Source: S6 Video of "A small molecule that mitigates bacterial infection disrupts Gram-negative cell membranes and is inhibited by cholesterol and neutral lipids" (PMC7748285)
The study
The authors test what a small molecule, JD1, does to the Gram-negative bacterium Salmonella Typhimurium and to mammalian cells, using infected cultured cells, broth cultures, artificial membranes and mice.

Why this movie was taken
It is one of a set of live recordings of infected cells given vehicle (DMSO) or increasing doses of JD1; this one is 5 µM, the highest dose in the set. The cells are RAW 264.7 mouse macrophage-like cells infected with S. Typhimurium SL1344 carrying a chromosomal sifB::gfp reporter. Green is GFP from the bacteria; the grey image appears to be transmitted light and shows the cells. Gentamicin is in the medium to stop growth of bacteria outside cells. Single panel; the GFP images were taken as five planes over 15 µm and projected. One image every 30 min; the printed clock runs from 0.0 to 16.0 hours, with time 0 about 2 h after infection, when JD1 was added. The printed "D13" is not explained in the paper and is probably an internal compound or well label. Scale bar 20 µm.

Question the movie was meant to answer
How do the bacterial GFP signal and the macrophages behave over time at this dose of JD1?

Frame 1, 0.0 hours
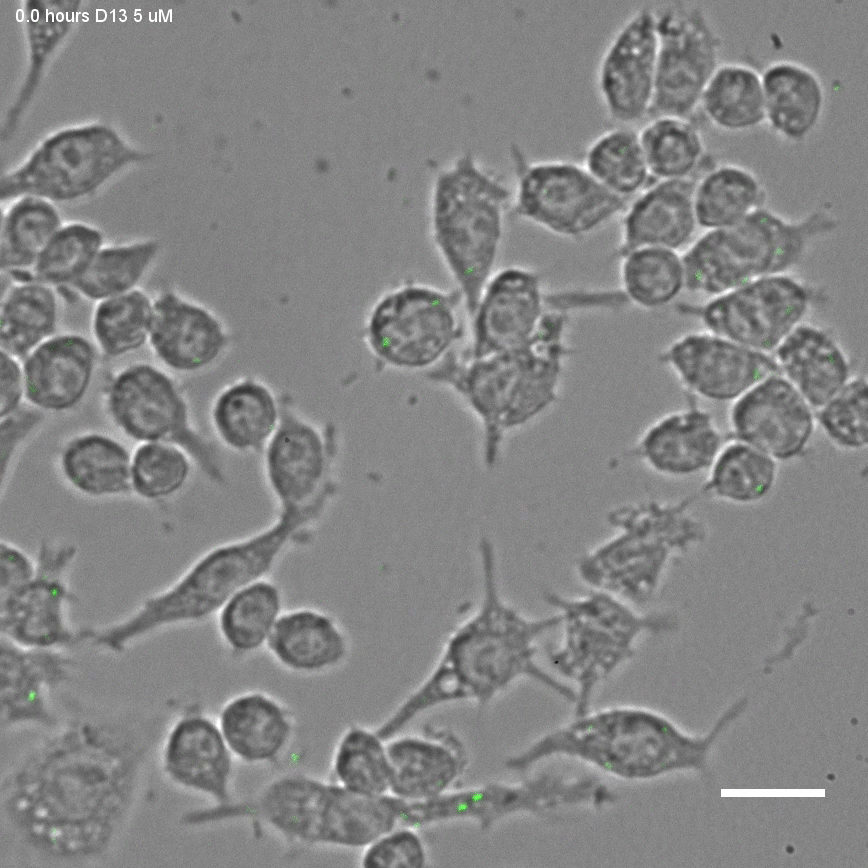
The system is a macrophage and the bacterium living inside it. RAW 264.7 cells engulf *Salmonella* into a phagosome that would normally acidify and kill it. From other work, the bacterium senses the acidic, nutrient-poor vacuole and switches on its SPI-2 secretion system through the SsrA/SsrB regulators. SPI-2 effectors, SifB among them, are injected across the vacuole membrane, and the remodelled vacuole becomes a place to replicate. The sifB::gfp signal therefore reports bacteria that have sensed the vacuole and can still make protein. A brighter signal could mean more bacteria or stronger expression per bacterium, and a loss could mean death, leakage of GFP or promoter shut-off. JD1 has just been added, so the movie asks whether the bacteria build up a replicating population and whether the host tolerates the dose.

Infection is at an early stage. GFP appears as small, mostly faint puncta in a minority of macrophages, the brightest a pair in one elongated cell, consistent with single bacteria or small groups just turning on the reporter. Dim or uninduced bacteria would be missed. The macrophages look largely intact, with smooth-edged round cells beside spindle-shaped and ruffled, spread ones. One flattened cell is full of vesicles, so some variation in host condition precedes any drug effect.

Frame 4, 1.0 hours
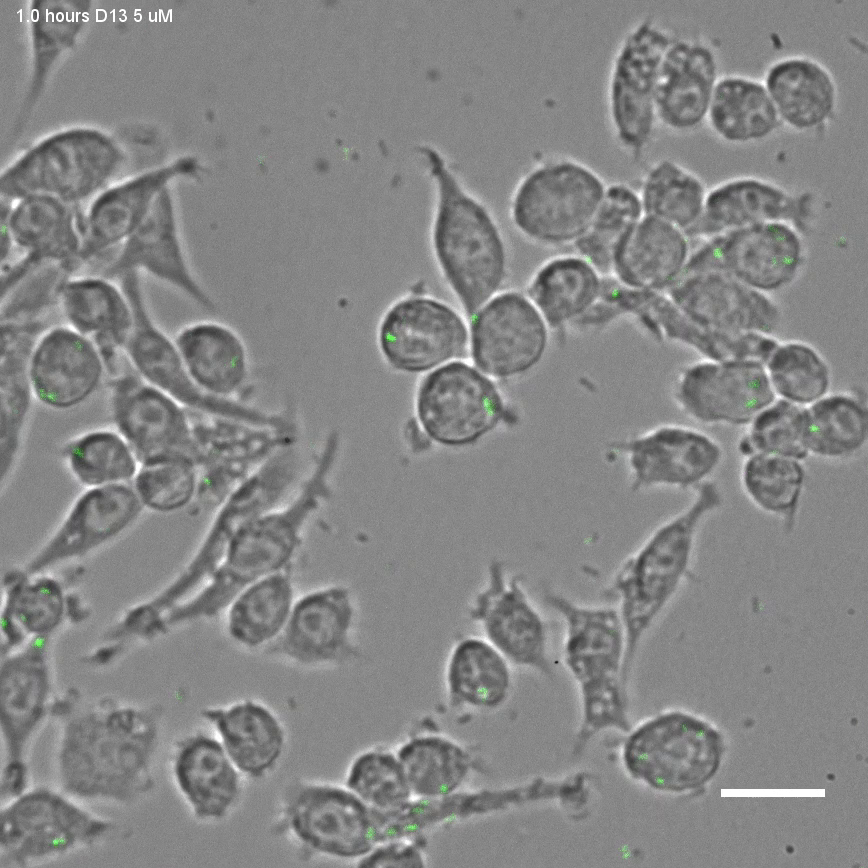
The bacterial population is still small, but its reporter is spreading: sifB::gfp puncta now show in more macrophages, and some are brighter. In the central cluster, one macrophage without a clear focus earlier gains a faint spot that strengthens into a short bright patch at its edge. This fits continued SPI-2 induction, perhaps with a little replication, so at least some bacteria can still make protein after JD1 addition. The response is uneven: in the long macrophage beneath its neighbours, the bright pair gives way to several dimmer, scattered puncta, through either bacterial movement or lost signal.

The host shows no general toxicity yet. Macrophages keep crawling and alternating between spread and round shapes. One process-bearing cell rounded up and was replaced by two adjacent smaller cells, probably a division, with GFP in one. The vesicle-filled cell apparently did the same, so its earlier appearance was probably not a sign of dying.

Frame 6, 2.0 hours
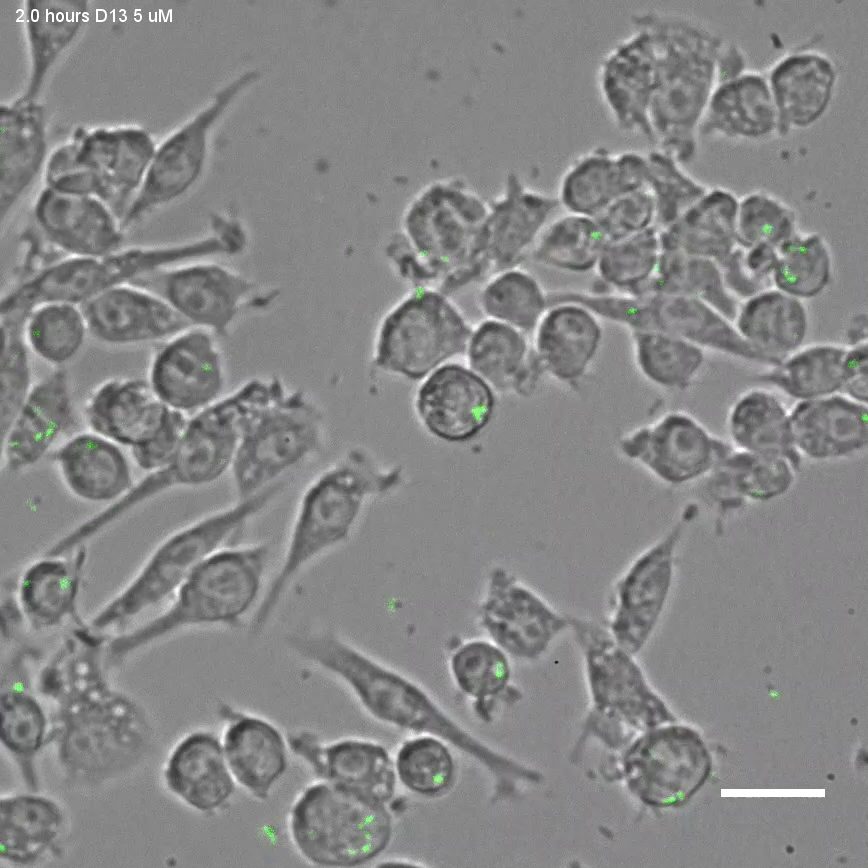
The bacteria are still making GFP an hour further into JD1 exposure, and the clearest gains are in macrophages that already held foci. In the central cluster, the edge patch has become a brighter, more compact focus, and foci in two small round cells have strengthened. This fits continued sifB induction, with or without limited replication; no macrophage is filled with bacteria. The lower elongated macrophage has rounded up with several bright puncta, so the scattering noted earlier was more likely bacterial redistribution than lost signal.

Host division is probably sharing out the infection. In the right-hand cluster, a swollen, round, GFP-positive macrophage was replaced by two smaller neighbours, both with foci, which would lower the load per cell without killing bacteria. A GFP-poor central cell also probably divided.

Most macrophages keep moving and changing shape. One flat cell shows more distinct pale vacuoles, possibly macropinosomes or early stress. A few GFP specks lie outside cells, so not all signal is intracellular.

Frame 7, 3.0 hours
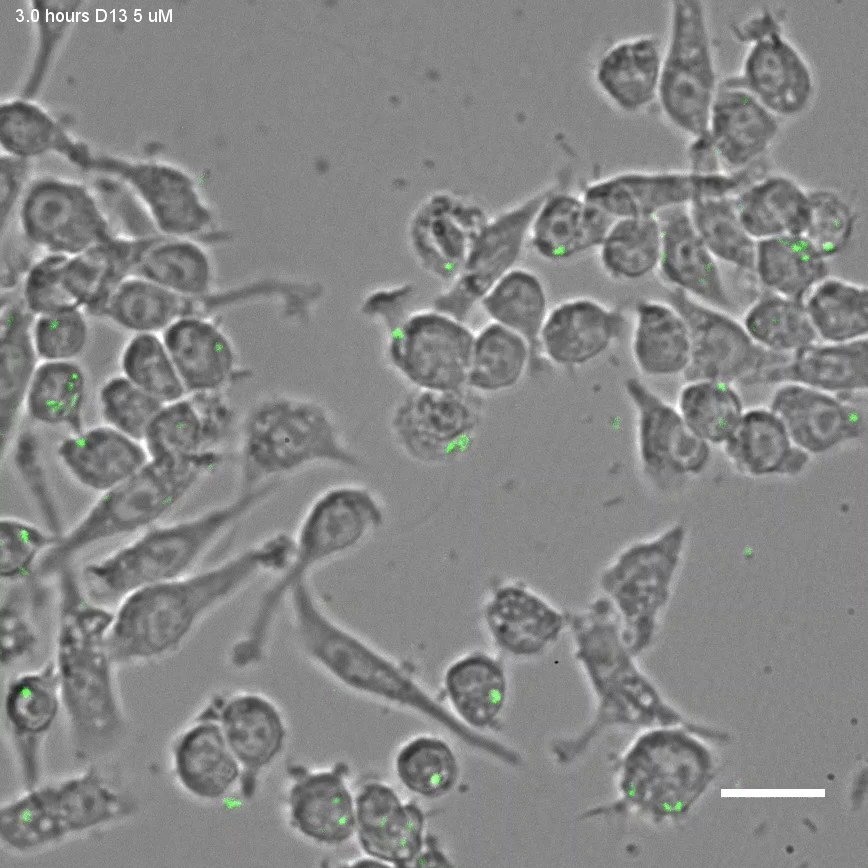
The bacteria remain reporter-positive at 3 h, but the infection stays as discrete foci, with no macrophage filling up. The compact foci in two isolated round macrophages persist and look slightly stronger, consistent with continued GFP synthesis. GFP is also stable, so persistence alone does not prove viability.

Host division probably continues to partition the infection. On the left, a round, weakly GFP-positive macrophage with a dark, plate-like centre was replaced by two cells pressed together along a flat face, with a focus in only one. A swollen, multi-focus macrophage at the bottom gave way to smaller GFP-positive cells, also probably by division.

One infected macrophage in the central cluster changed sharply: its crisp, rounded outline became flat, pale and granular, while its bacterial patch widened at the edge. This could be respreading or early lytic death; its later fate should tell. The vacuolated flat cell now appears elongated with fewer vacuoles, favouring a reversible state over progressive toxicity.

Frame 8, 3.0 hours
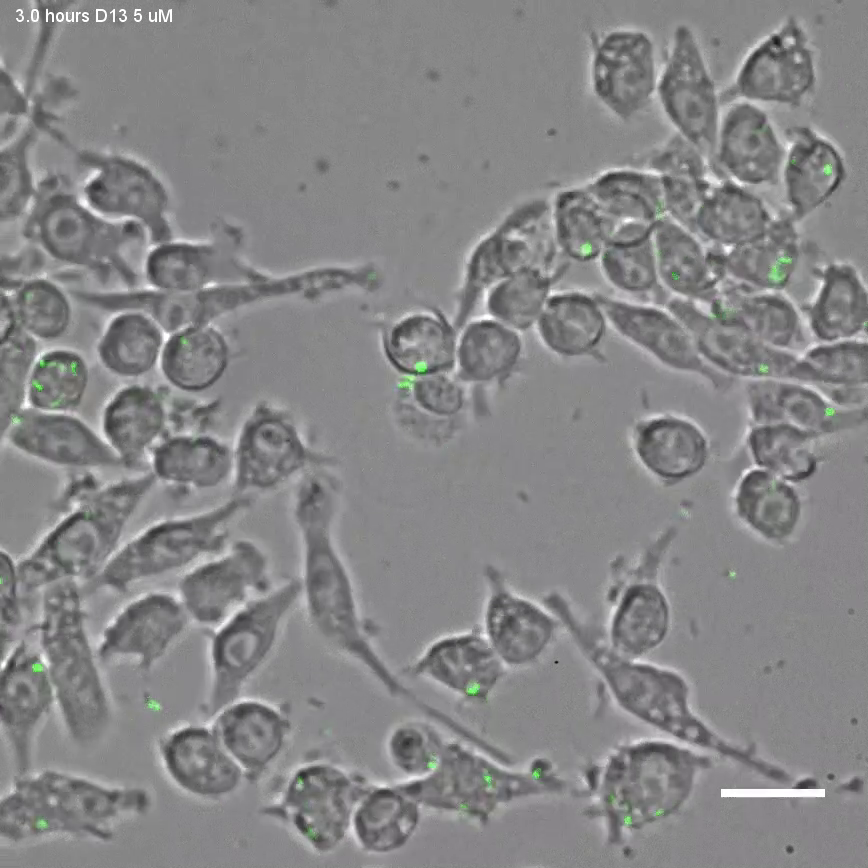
The infected macrophage flagged in the central cluster is probably dying. Its flat, granular body has become a pale remnant around a compact, nucleus-like structure, with GFP at its edge. This favours loss of membrane integrity over respreading, although an overlapping neighbour could contribute. One such death cannot be assigned to JD1, since *Salmonella* itself can trigger macrophage pyroptosis.

Most hosts stay viable. One isolated round macrophage has spread and kept its focus, and the paired cells on the left have separated into smooth, round cells, as expected after division. At the bottom, a small, dense, round body beside a spread, GFP-positive macrophage could be a shrunken cell, but its origin is unclear.

The bacteria persist without filling any host. Several foci are brighter in the small multi-focus macrophage on the left, fitting continued sifB expression, while those in the large round macrophage at lower right are dimmer and more dispersed. The clock still reads 3.0, but the extent of cell movement suggests a later, probably half-hour, time point.

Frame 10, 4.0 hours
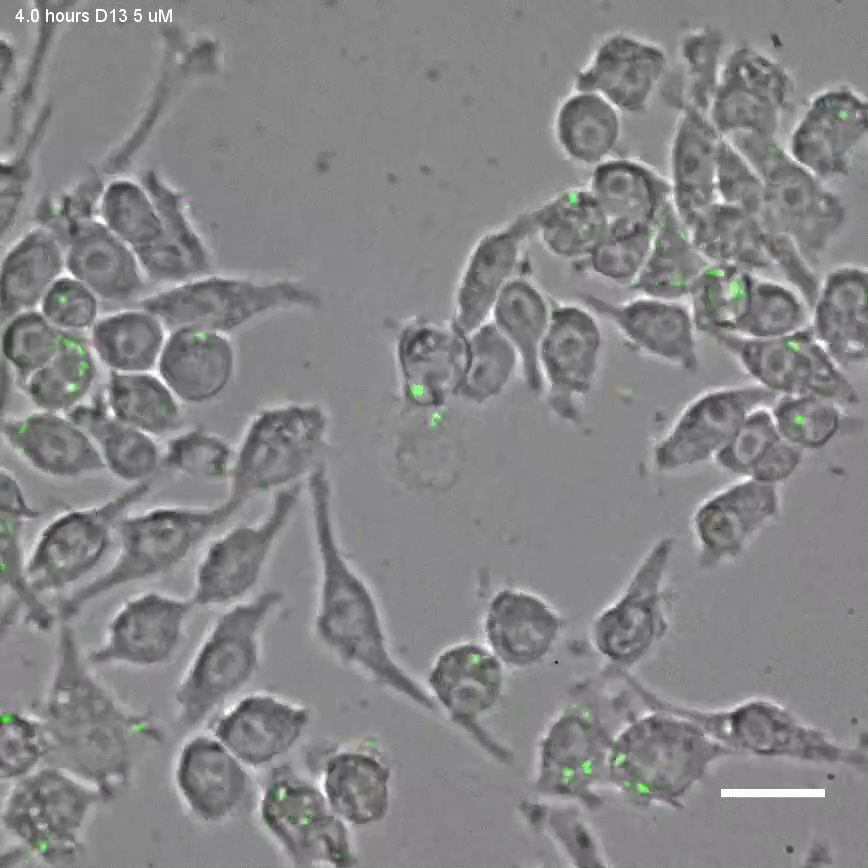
The infected macrophage flagged as dying has lysed: its crisp body became a granular ghost with no cell rim, which settles the earlier doubt about respreading. Its still fainter outline at the end of the interval comes with a softer image, so it need not mean that the remains are dissolving. The GFP patch at its edge shrank to a small focus but did not vanish, so some bacteria, or GFP-filled bacterial remains, outlasted their host. The rest may have leaked GFP, drifted away or been taken up by neighbours. The adjoining infected macrophage kept its focus, first swelling and then becoming irregular with pale vacuoles, so it may be stressed.

Elsewhere the bacteria persist without filling their hosts. In the right-hand cluster, a compact macrophage holds bright, elongated GFP patches beside a pale, vacuole-like interior. These could reflect local replication, stronger sifB expression or clustering as the host rounded.

At lower left, a flat macrophage has spread until its margin meets a formerly cell-free GFP speck, possibly the start of uptake. Its pallor could also be early damage. Most macrophages remain intact and mobile, so widespread host killing is not evident.

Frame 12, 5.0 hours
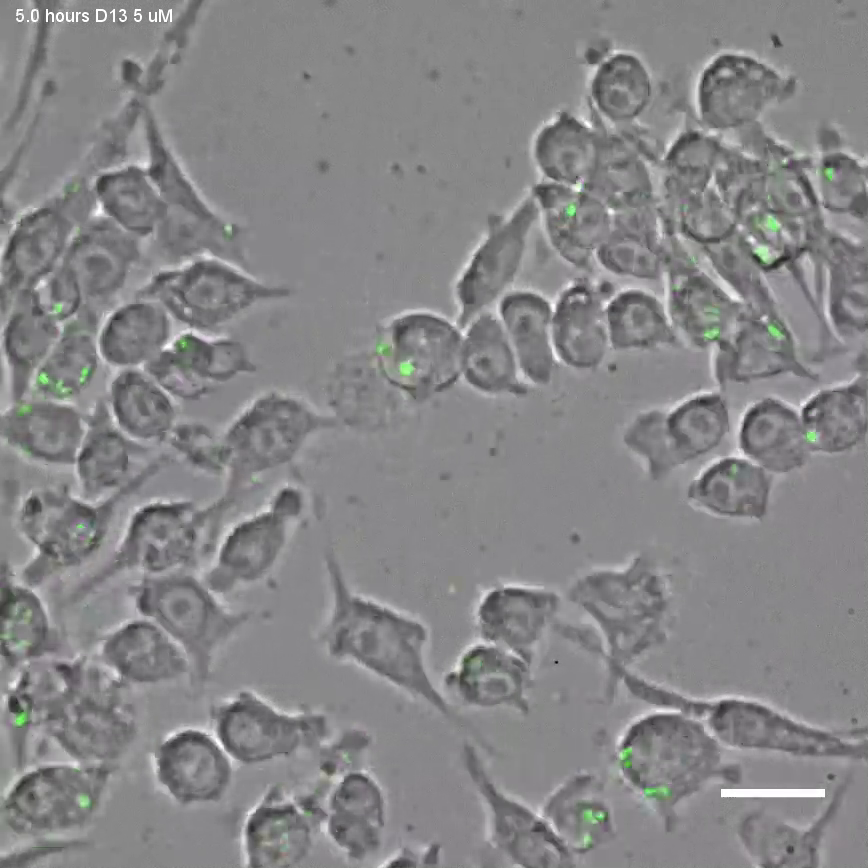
The bacteria are holding out as bright local clusters, and no host has been overrun. In the right-hand cluster, the compact macrophage with elongated GFP patches has probably moved deeper among its neighbours and still carries two intense foci, so its load is sustained. A neighbour's weak puncta have given way to brighter, closely spaced rod-like signals, suggesting continued sifB expression or regrouping; replication is possible, but bacterial movement between focal planes could also duplicate them.

The vacuolated macrophage beside the lysed cell has rounded into a smooth, intact cell, which argues against the progressive stress suspected earlier. It keeps its own focus, while the ghost's GFP now lies against its margin: perhaps uptake of the dead host's bacteria, perhaps only adhesion.

At lower left, the pale flat macrophage has contracted into a granular but coherent body, making its pallor more likely spreading than lysis. The speck it met is no longer distinct, so uptake remains unproven. Most hosts still crawl and change shape.

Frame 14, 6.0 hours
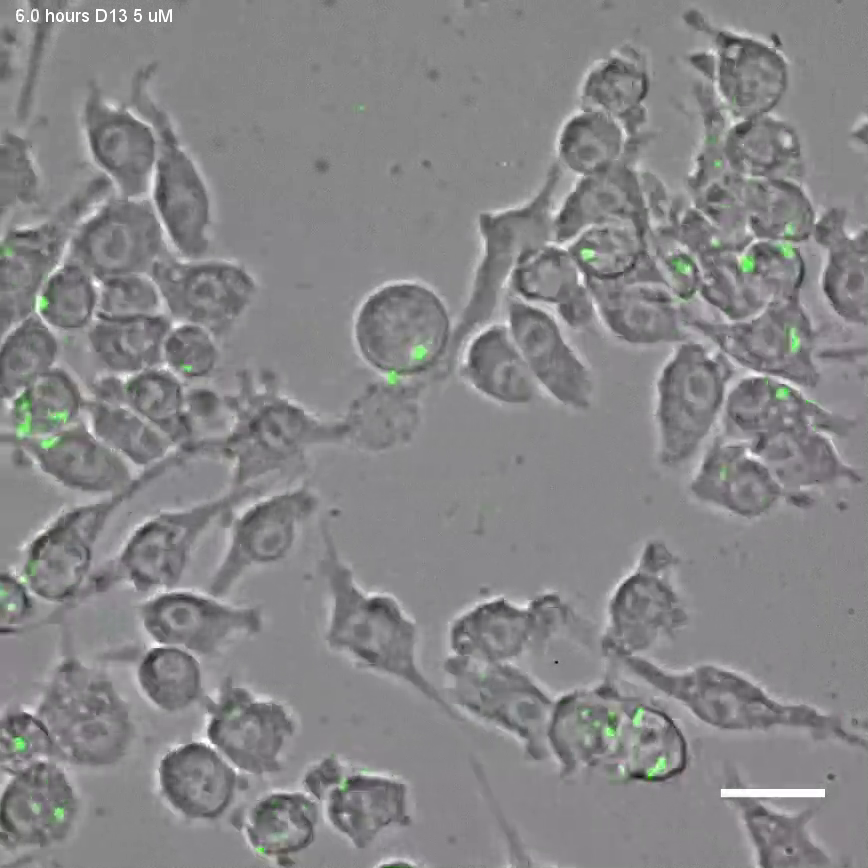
The bacteria are being retained and probably enriched in a few hosts, while most macrophages stay lightly infected or GFP-negative. At lower right, two infected macrophages have moved together and now overlap; both keep several bright, partly elongated foci, more distinct than an hour ago. The multi-focus macrophage on the left also shows more intense patches. Continued sifB expression with slow replication fits, but host rounding could also concentrate the signal. In the right-hand cluster, the closely spaced rod-like signals have gone, so they were more likely movement between focal planes than multiplication. A small, round, GFP-positive body there could be a shrunken host or a partly hidden cell.

The infected macrophage beside the ghost has become a large, smooth sphere with no clear nucleus. Mitotic rounding is likely, as with earlier dividing cells, but pre-lytic swelling is possible. The ghost's focus remains at its border, so uptake is still unproven. No new lysis is evident, and most hosts keep crawling.

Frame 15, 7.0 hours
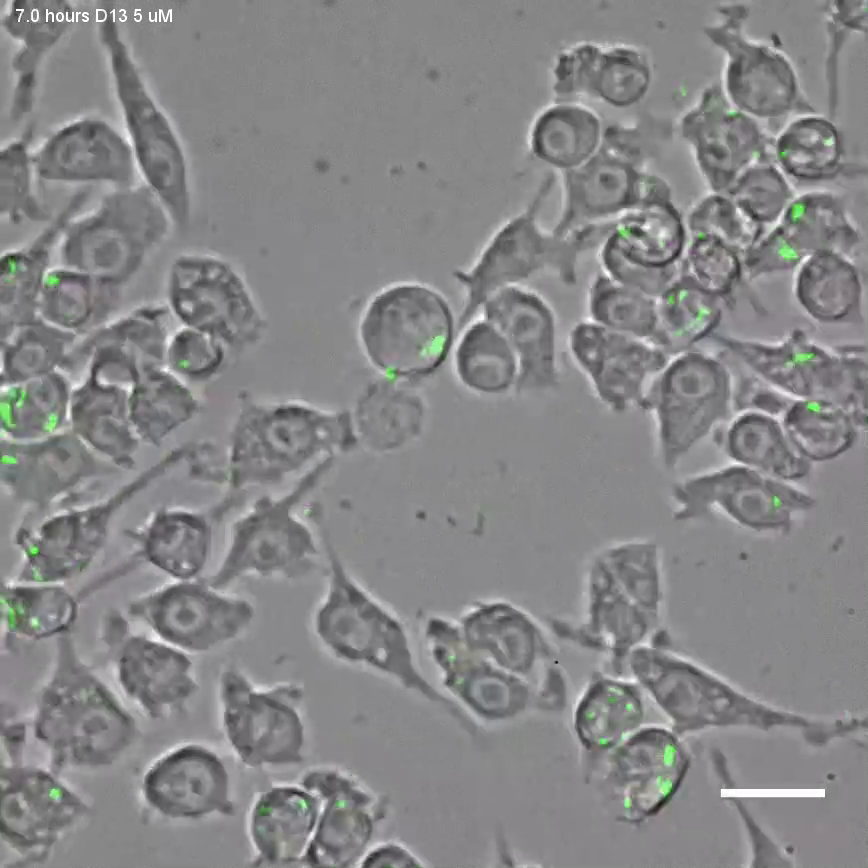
The bacteria are still producing or retaining GFP in a subset of hosts, with no sign of a general collapse. At lower right, the two overlapping macrophages have separated: the smaller carries scattered puncta, the larger brighter, elongated patches along its margin. Both are therefore infected, and the patches, like the enlarged focus in the large central sphere, fit slow replication or stronger sifB expression. Bacterial regrouping or a better focal plane could also contribute.

That sphere, about 18 µm across, has neither divided nor lysed about an hour after it became smooth and featureless. That is not too long for mitotic rounding, so a delayed or ongoing division remains likely, with pre-lytic swelling as the alternative. The ghost's focus still sits at its border, not visibly taken up.

In the right-hand cluster, a round macrophage now holds a curved row of GFP signals, possibly the formerly half-hidden small body, though crowding makes tracking uncertain. Several round neighbours have pale, vacuole-like interiors, some with little GFP, suggesting host stress or heightened vesicle traffic. No new lysis is evident, and most macrophages remain mobile.

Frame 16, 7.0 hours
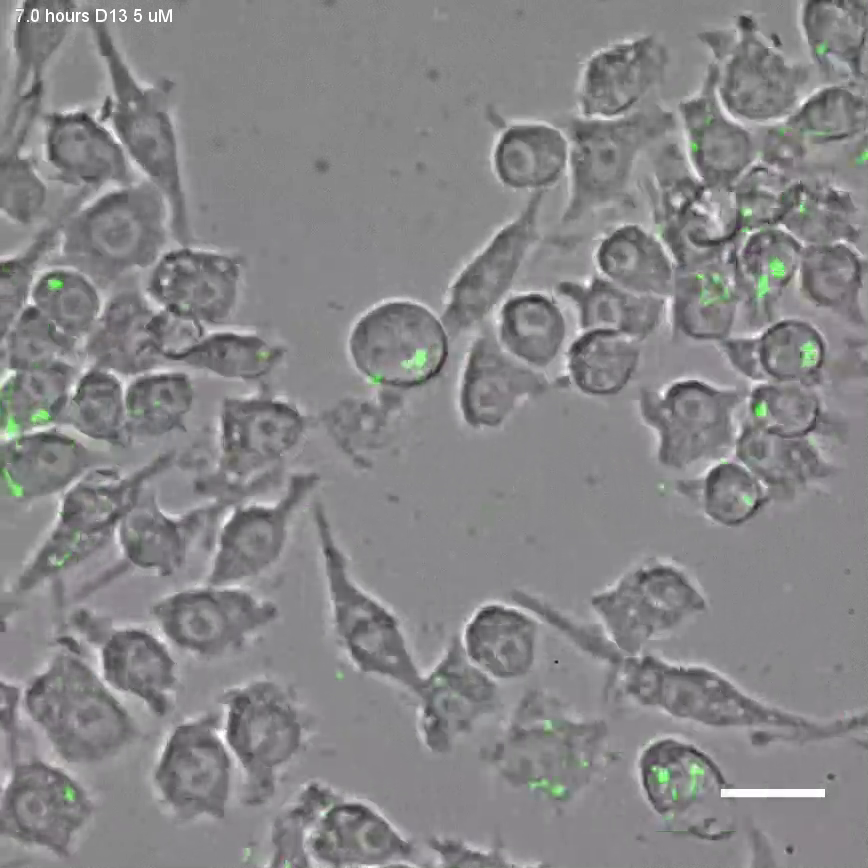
A second infected macrophage may be dying. At lower right, the smaller of the two separated hosts, round and sharply outlined before, has apparently become a pale, granular sheet with ragged margins and puncta spread across it. This resembles the early stage of the cell that lysed earlier, but another flat macrophage recovered from similar pallor, so extreme spreading remains possible. Its larger partner stays intact, its bright patches now deeper inside the cell.

The bacteria still hold their GFP. In the right-hand cluster, the curved row has become a tangle of thin, rod-like signals, suggesting a group of bacteria rearranging, perhaps with slow replication. A spread macrophage has probably rounded up there, gathering its signal into a broader patch.

The central sphere remains whole and undivided, while the neighbouring ghost has crumpled into irregular debris. A small round macrophage on the left has apparently elongated with only a faint focus left, so its motility persists. The clock repeats 7.0, but cell movement suggests about 7.5 h.

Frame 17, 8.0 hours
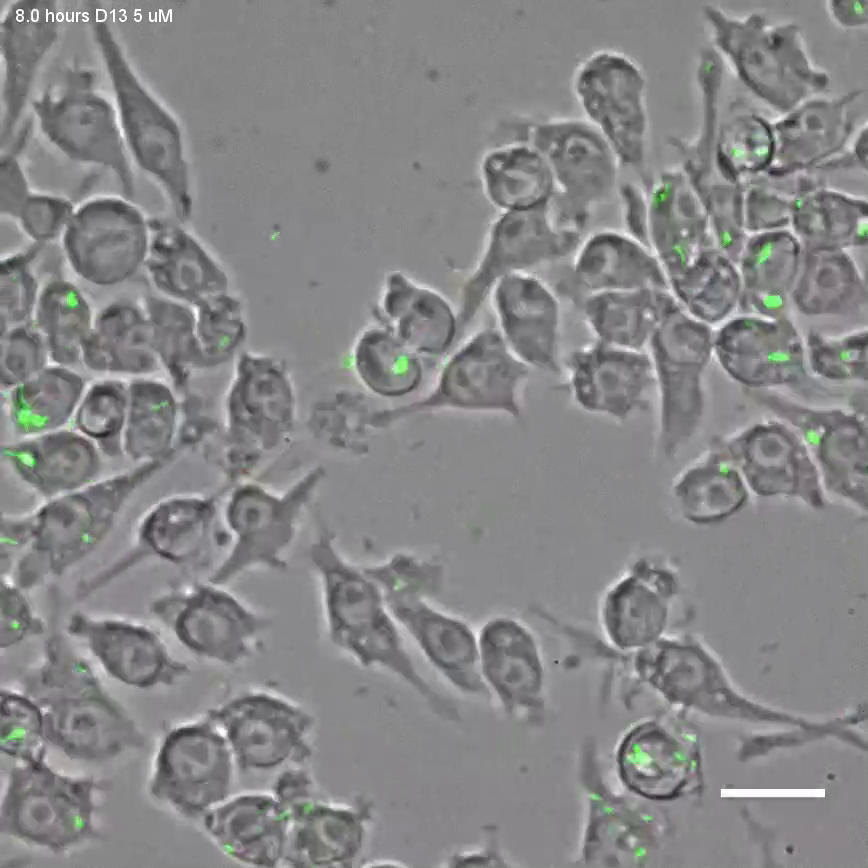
The large infected sphere has divided, which confirms that it was in mitosis: two smaller macrophages now press together in its place. The bright GFP patch is in only one daughter, and the other has none visible, so the bacteria were inherited as a group. Division at this dose shows that at least this infected host could still complete the cell cycle, after about two hours as a smooth sphere. The ghost's focus still sits outside the infected daughter. On the left, a spread macrophage has become a smooth sphere with a faint internal band, probably entering mitosis.

The pale, granular macrophage at lower right has apparently moved below its partner and regained an elongated shape, still carrying puncta, which favours extreme spreading over death. Its partner has rounded further but keeps bright foci.

Across the field, GFP is now about eight times its total at drug addition, so the bacteria have gone on making reporter under JD1, through stronger sifB expression, slow replication or both. In the right-hand cluster, the tangle of rod-like signals is no longer recognisable, although several neighbours hold compact, bright patches; regrouping, a change of focus or local signal loss could explain this.

